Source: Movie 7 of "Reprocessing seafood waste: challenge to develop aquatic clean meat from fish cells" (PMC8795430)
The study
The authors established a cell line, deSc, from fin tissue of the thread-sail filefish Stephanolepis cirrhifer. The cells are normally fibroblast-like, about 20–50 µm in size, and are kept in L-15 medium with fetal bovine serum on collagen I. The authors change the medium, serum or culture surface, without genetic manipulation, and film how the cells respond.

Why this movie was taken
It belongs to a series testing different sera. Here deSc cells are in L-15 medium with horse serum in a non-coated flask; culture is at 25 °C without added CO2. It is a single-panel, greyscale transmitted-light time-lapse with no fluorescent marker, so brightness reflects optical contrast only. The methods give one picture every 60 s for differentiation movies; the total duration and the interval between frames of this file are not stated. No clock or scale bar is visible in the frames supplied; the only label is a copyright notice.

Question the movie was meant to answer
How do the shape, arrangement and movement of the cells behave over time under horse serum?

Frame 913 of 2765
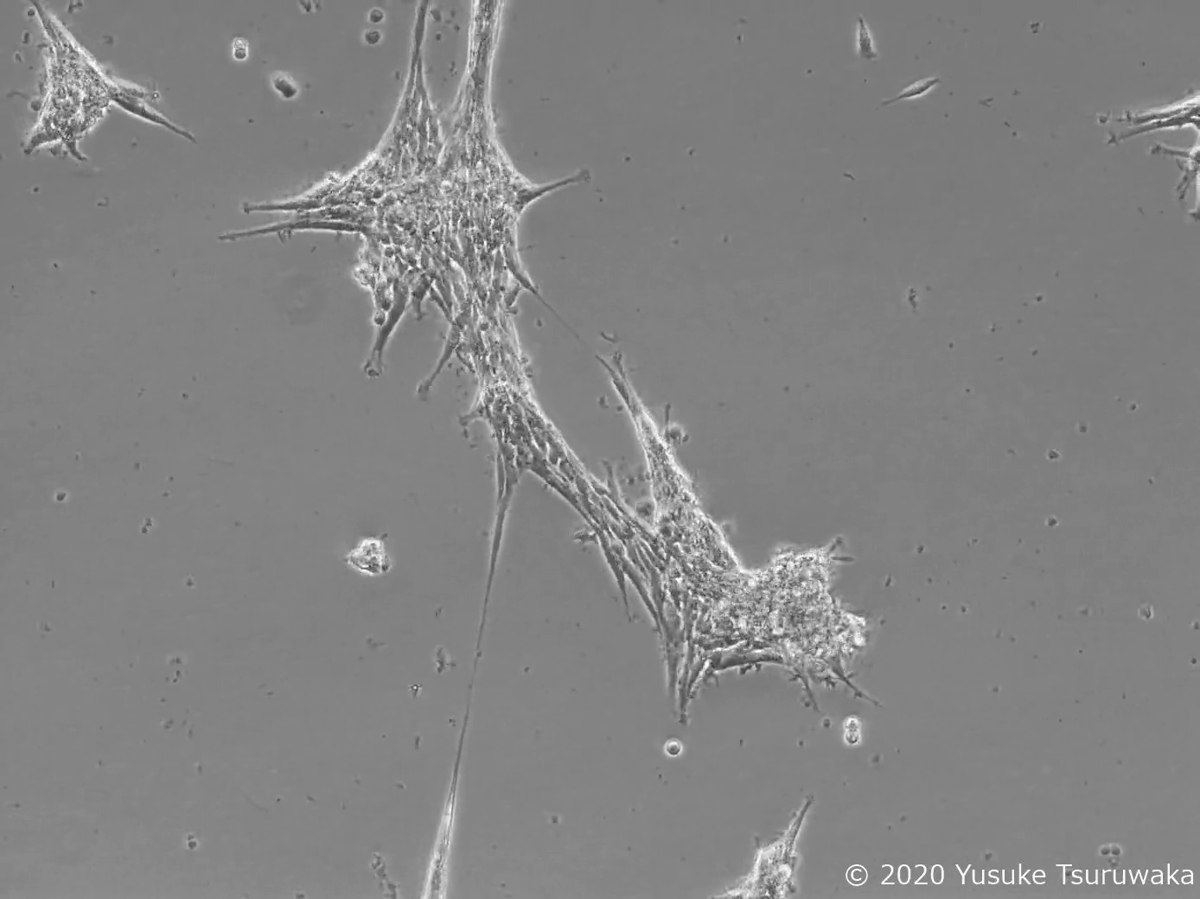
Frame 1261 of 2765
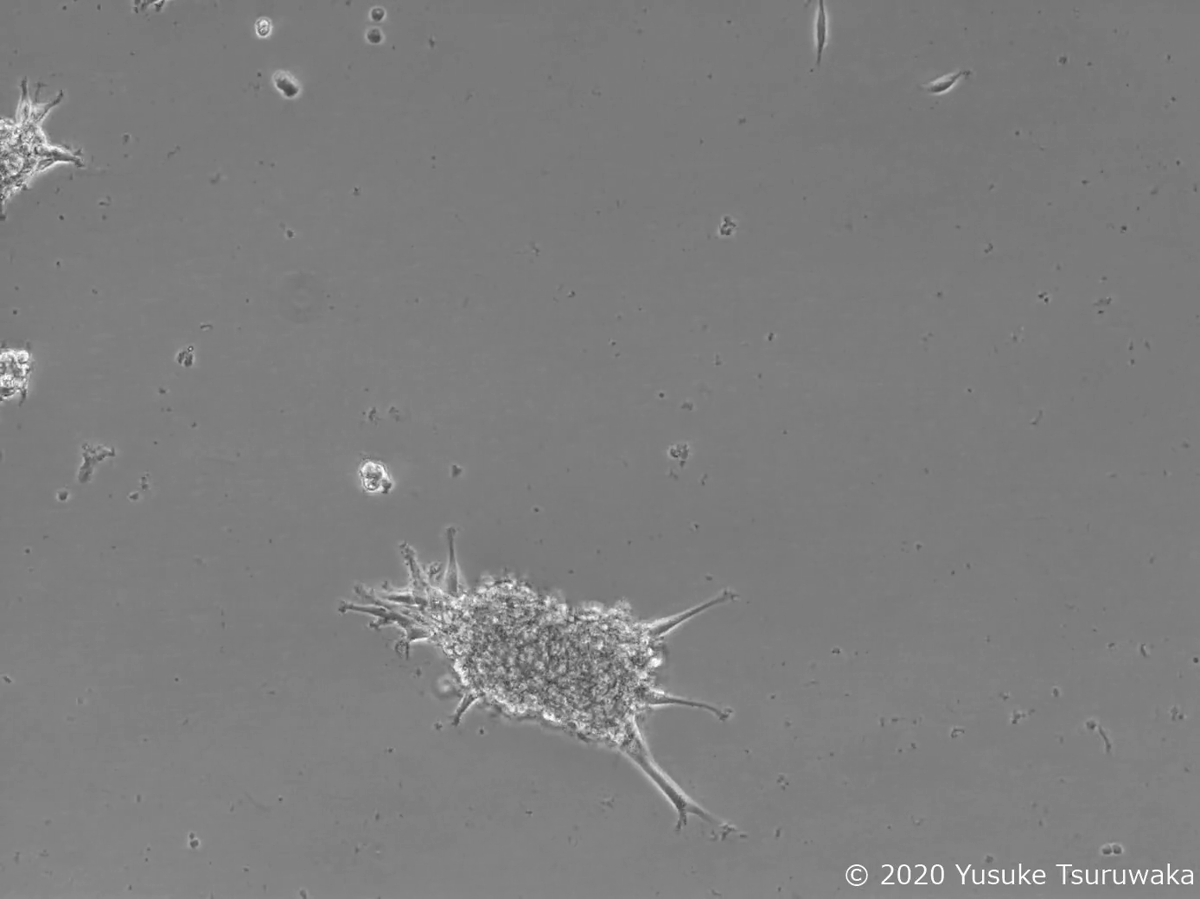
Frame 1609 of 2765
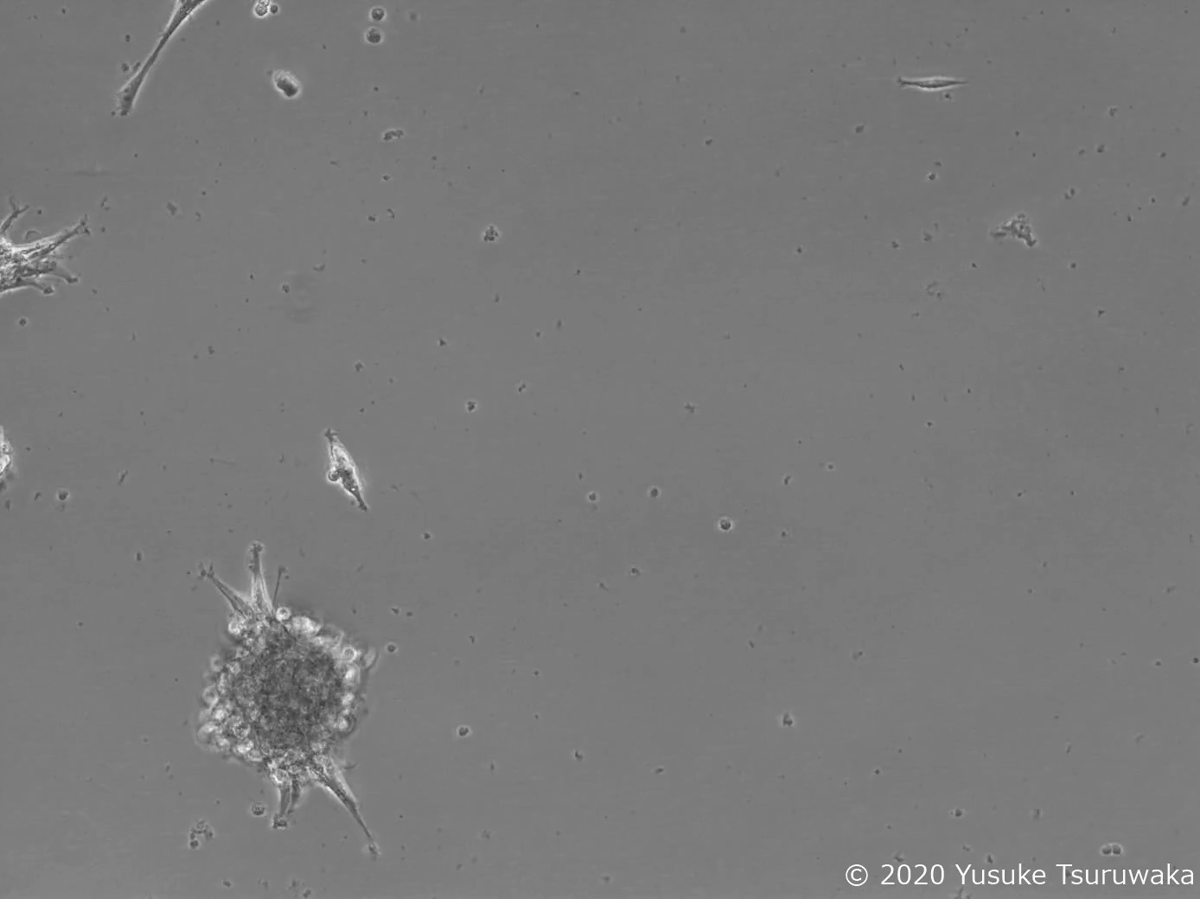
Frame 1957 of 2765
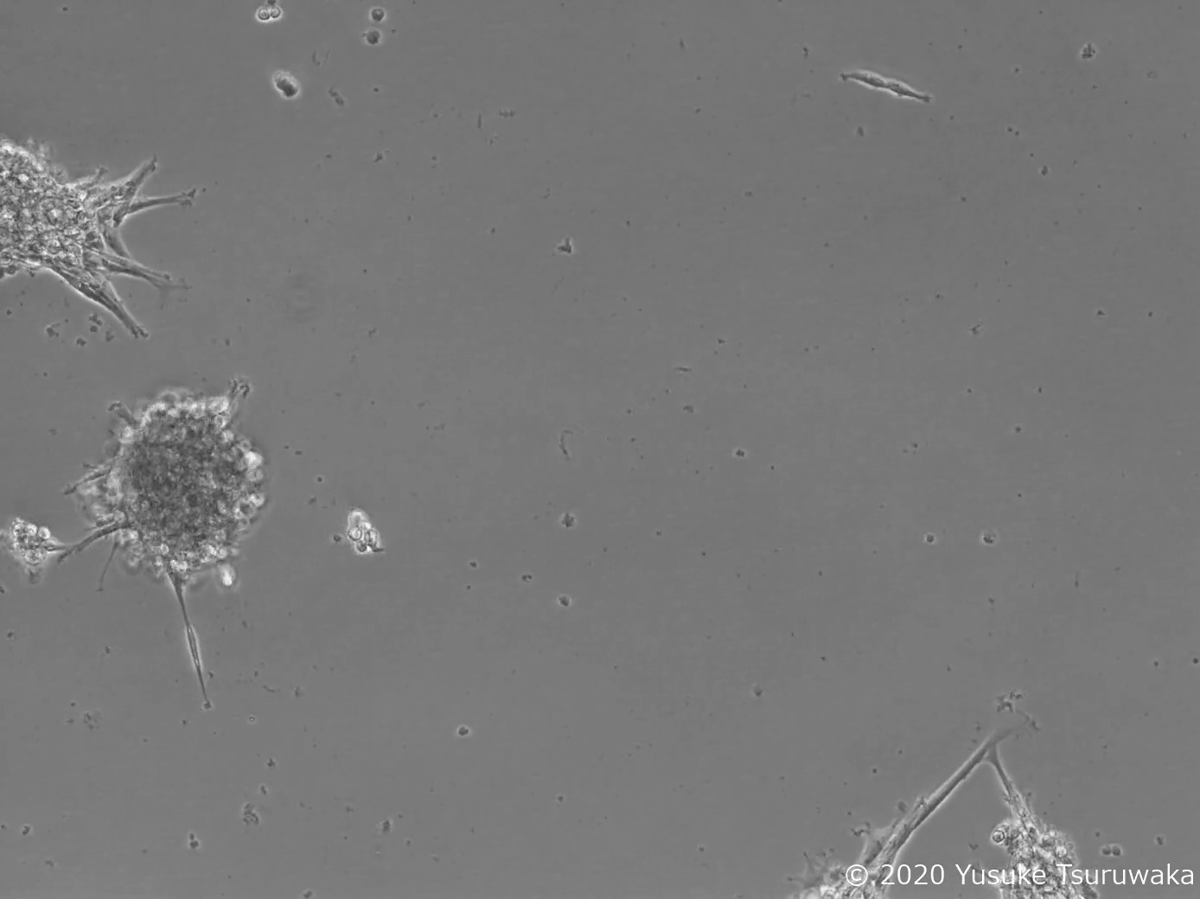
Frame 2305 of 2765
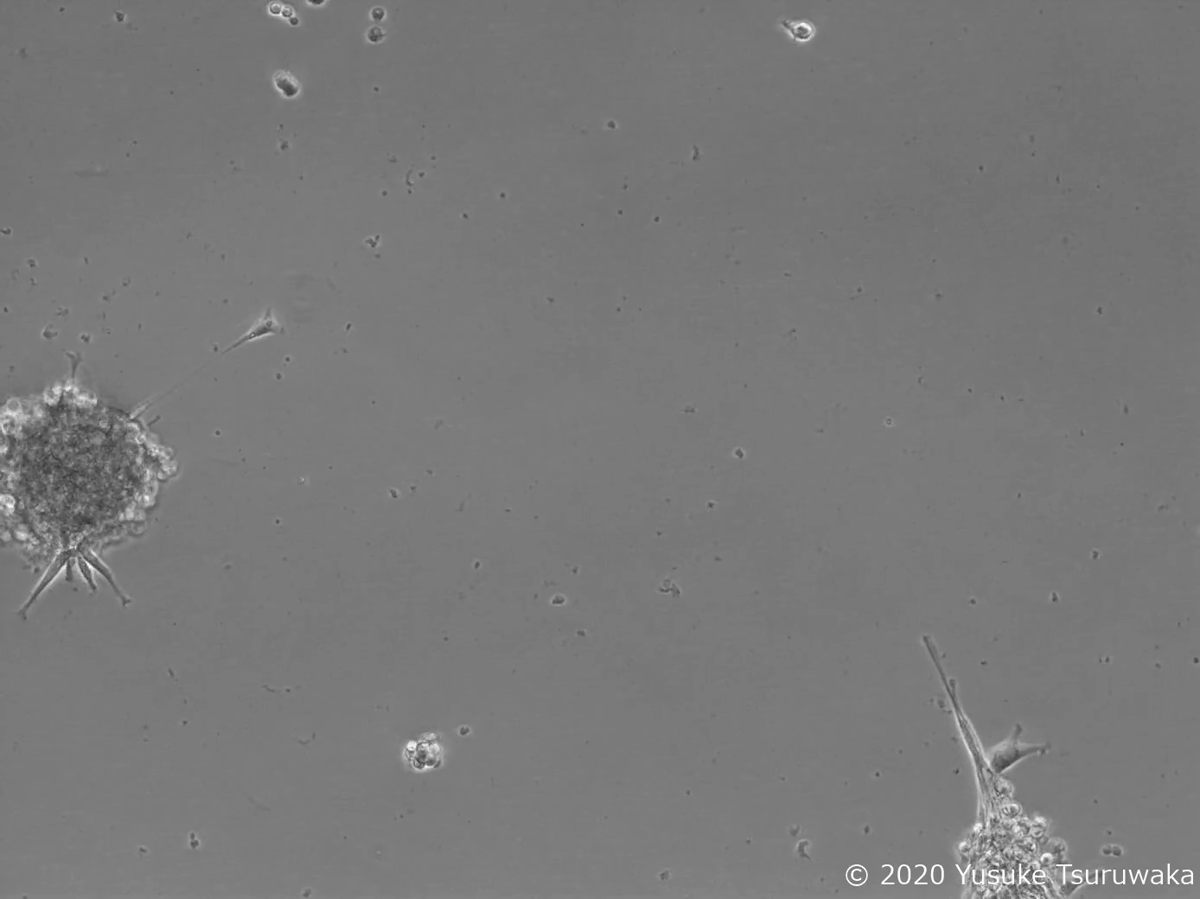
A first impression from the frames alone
The small cluster passes close to the spheroid and moves away instead of fusing. Seen: the cluster hardly moves from about frame 316 to 947. As the collapsed aggregate settles below it, it shifts upward (947 to 1341). It lies beside the spheroid at 1814 to 1893, then travels down and away as the spheroid goes up and left, covering about two spheroid diameters from frame 1735 to 2287, and then nearly stalls. Over a similar period the spheroid hauled in a comparable small clump at the left margin. Debris fixed to the plastic keeps its place, so this is not stage drift. Inference: near contact may trigger repulsion, as in contact inhibition of locomotion, or the cluster may lack adhesive competence. The movement is not purely avoidance: between 1735 and 1893 the cluster also drifts toward the level of the spheroid.

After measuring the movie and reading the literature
Small cell clump passes a larger ball, unfused
In a dish of fish fin cells, one small crawling clump came close to a much larger cell ball twice without visibly touching it and then crawled off; ordinary crawling and a missed contact explain this most simply, although one clump is too few to rule out a weak avoidance.

What cannot be tested comes first: this is one clump with two close passes and no perturbation, so no cause can be established.

Filefish fin cells in horse serum on bare plastic crawl into nets, which collapse into adherent, many-armed colonies. The authors call these CoCoon and report that they crawl and fuse. The first reader noticed a tiny clump that did not fuse.

The description holds. The clump is almost parked until about frame 946, comes within 28 px of the large aggregate at 1316 and again at 1876, fuses in 0 of 2 passes, travels about 320 px between 1736 and 2281, then stalls. Debris fixed to the plastic moves at most 2.5 px.

The proposed meaning, repulsion triggered by near contact, is not supported. Contact inhibition is defined by contact, and none is visible in either pass. Before the second departure the clump is stretched between two opposite arms, 76-84 degrees from the bearing to the spheroid. Between 1941 and 1951 the upper arm lets go and the body jumps 43 px sideways and 9 px outward. I read this as ordinary crawling by release of one pole. A randomisation test finds no excess outward motion in 16 of 16 comparisons (p 0.18-0.62).

Several measurements lean the other way. The test detects a bias of 8 px per 20 frames well over the whole film, but only 29% of the time in 1736-2306. After the first pass the clump itself moved 36 px outward in 200 frames while the spheroid barely receded. Of 17 large steps, 14 were outward, and below a 45 px gap 75% of 28 overlapping intervals were outward. These come from one persistent path and are not independent, so weak avoidance is neither shown nor excluded. Against it, the clump moved 25 px towards the spheroid in 1816-1906.

One other small clump gives a comparison. Its tip meets an arm of the spheroid at 1946-1956, and it is on the surface by 1981. That being gripped decides fusion is an inference from one captured and one uncaptured clump.

In Movie 6, on another surface, small aggregates also lie near large ones unfused; a rough census has 15 of 79 pairings later separating, as context only. Fig. 4c shows small unfused colonies near larger ones.

That cells must first meet by migration and then adhere is known, as is coalescence of loosely attached spheroids. What is left as new is one near miss, which is expected among crawling colonies. Observation confirmed, repulsion unsupported, interest low.

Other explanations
1. Avoidance at a distance, by secreted or flow cues (about 12%). For: 14 of 17 large steps outward; 36 px outward within 200 frames of the first pass while the spheroid receded only 1 px. Against: randomisation null; 1816-1906 the cluster moved 25 px towards the spheroid; after the second pass the first 50 frames gave only 2 px outward. Not excluded.
2. Contact repulsion, i.e. contact inhibition of locomotion (about 8%). For: same outward steps. Against: 0 of 2 passes show contact; arms too thin to see could have touched.
3. The cluster lacks adhesion (about 8%). For: it never fuses from 306 to 2761. Against: it coheres and sticks to the plastic; adhesion to the spheroid was never tested, as no contact is seen.
4. An unseen tether or fibre released at 1941-1951 (about 3%). No tether visible.
5. Flow or stage movement (about 2%). Against: fixed debris and visible arm extension and release.

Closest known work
PMC8795430 (source, opened): same movie; moving, fusing colonies. Left as new: one clump passing twice unfused.
PMC3422298 (opened; nearest in idea): MDCK cells on laminin aggregate in two steps, migration until they meet and then reversible adhesion. Same: meeting by migration limits aggregation. Differs: epithelial single cells.
PMC6815607 (opened): human mesenchymal stem cells loosely attached migrate into small spheroids, several of which coalesce. Differs: species; no failed encounters in the passages read.
PMC8074759 (opened in part): finger-like protrusions bring A549 cells into contact. Differs: floating tumour cells.
PMC4509518 (opened): defines contact inhibition of locomotion as a change after contact; no contact is seen here.
PMC4058079 (search abstract only): Eph-driven repulsion of prostate cancer cells.
My ten searches found no report of a small aggregate avoiding a spheroid.

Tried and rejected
Drift and repeated frames: rejected. Hidden contact: not found. Directional avoidance: test null but limited in power, so undecided for weak bias. My first draft said the cluster did not flee after the first pass and that the spheroid did most of the separating; a check contradicts this (36 px outward by the cluster in 200 frames, spheroid 1 px), so both are withdrawn. Whole-track control on the captured clump: failed, because its mask touches the frame edge and then joins the spheroid; capture is judged by eye. Movie 6 census: one-radius cutoff, equivalent-circle gaps, broken tracks and overlapping pairs; a check checks by eye only that small aggregates lie unfused near larger ones. Speed in um/h not attempted (no scale bar, frame interval of file not stated). Axis script stopped after 1936 at a missing track point; the stepping analysis was completed in a check, the axis not beyond 1936. Spheroid positions around 2021-2041 are unreliable.

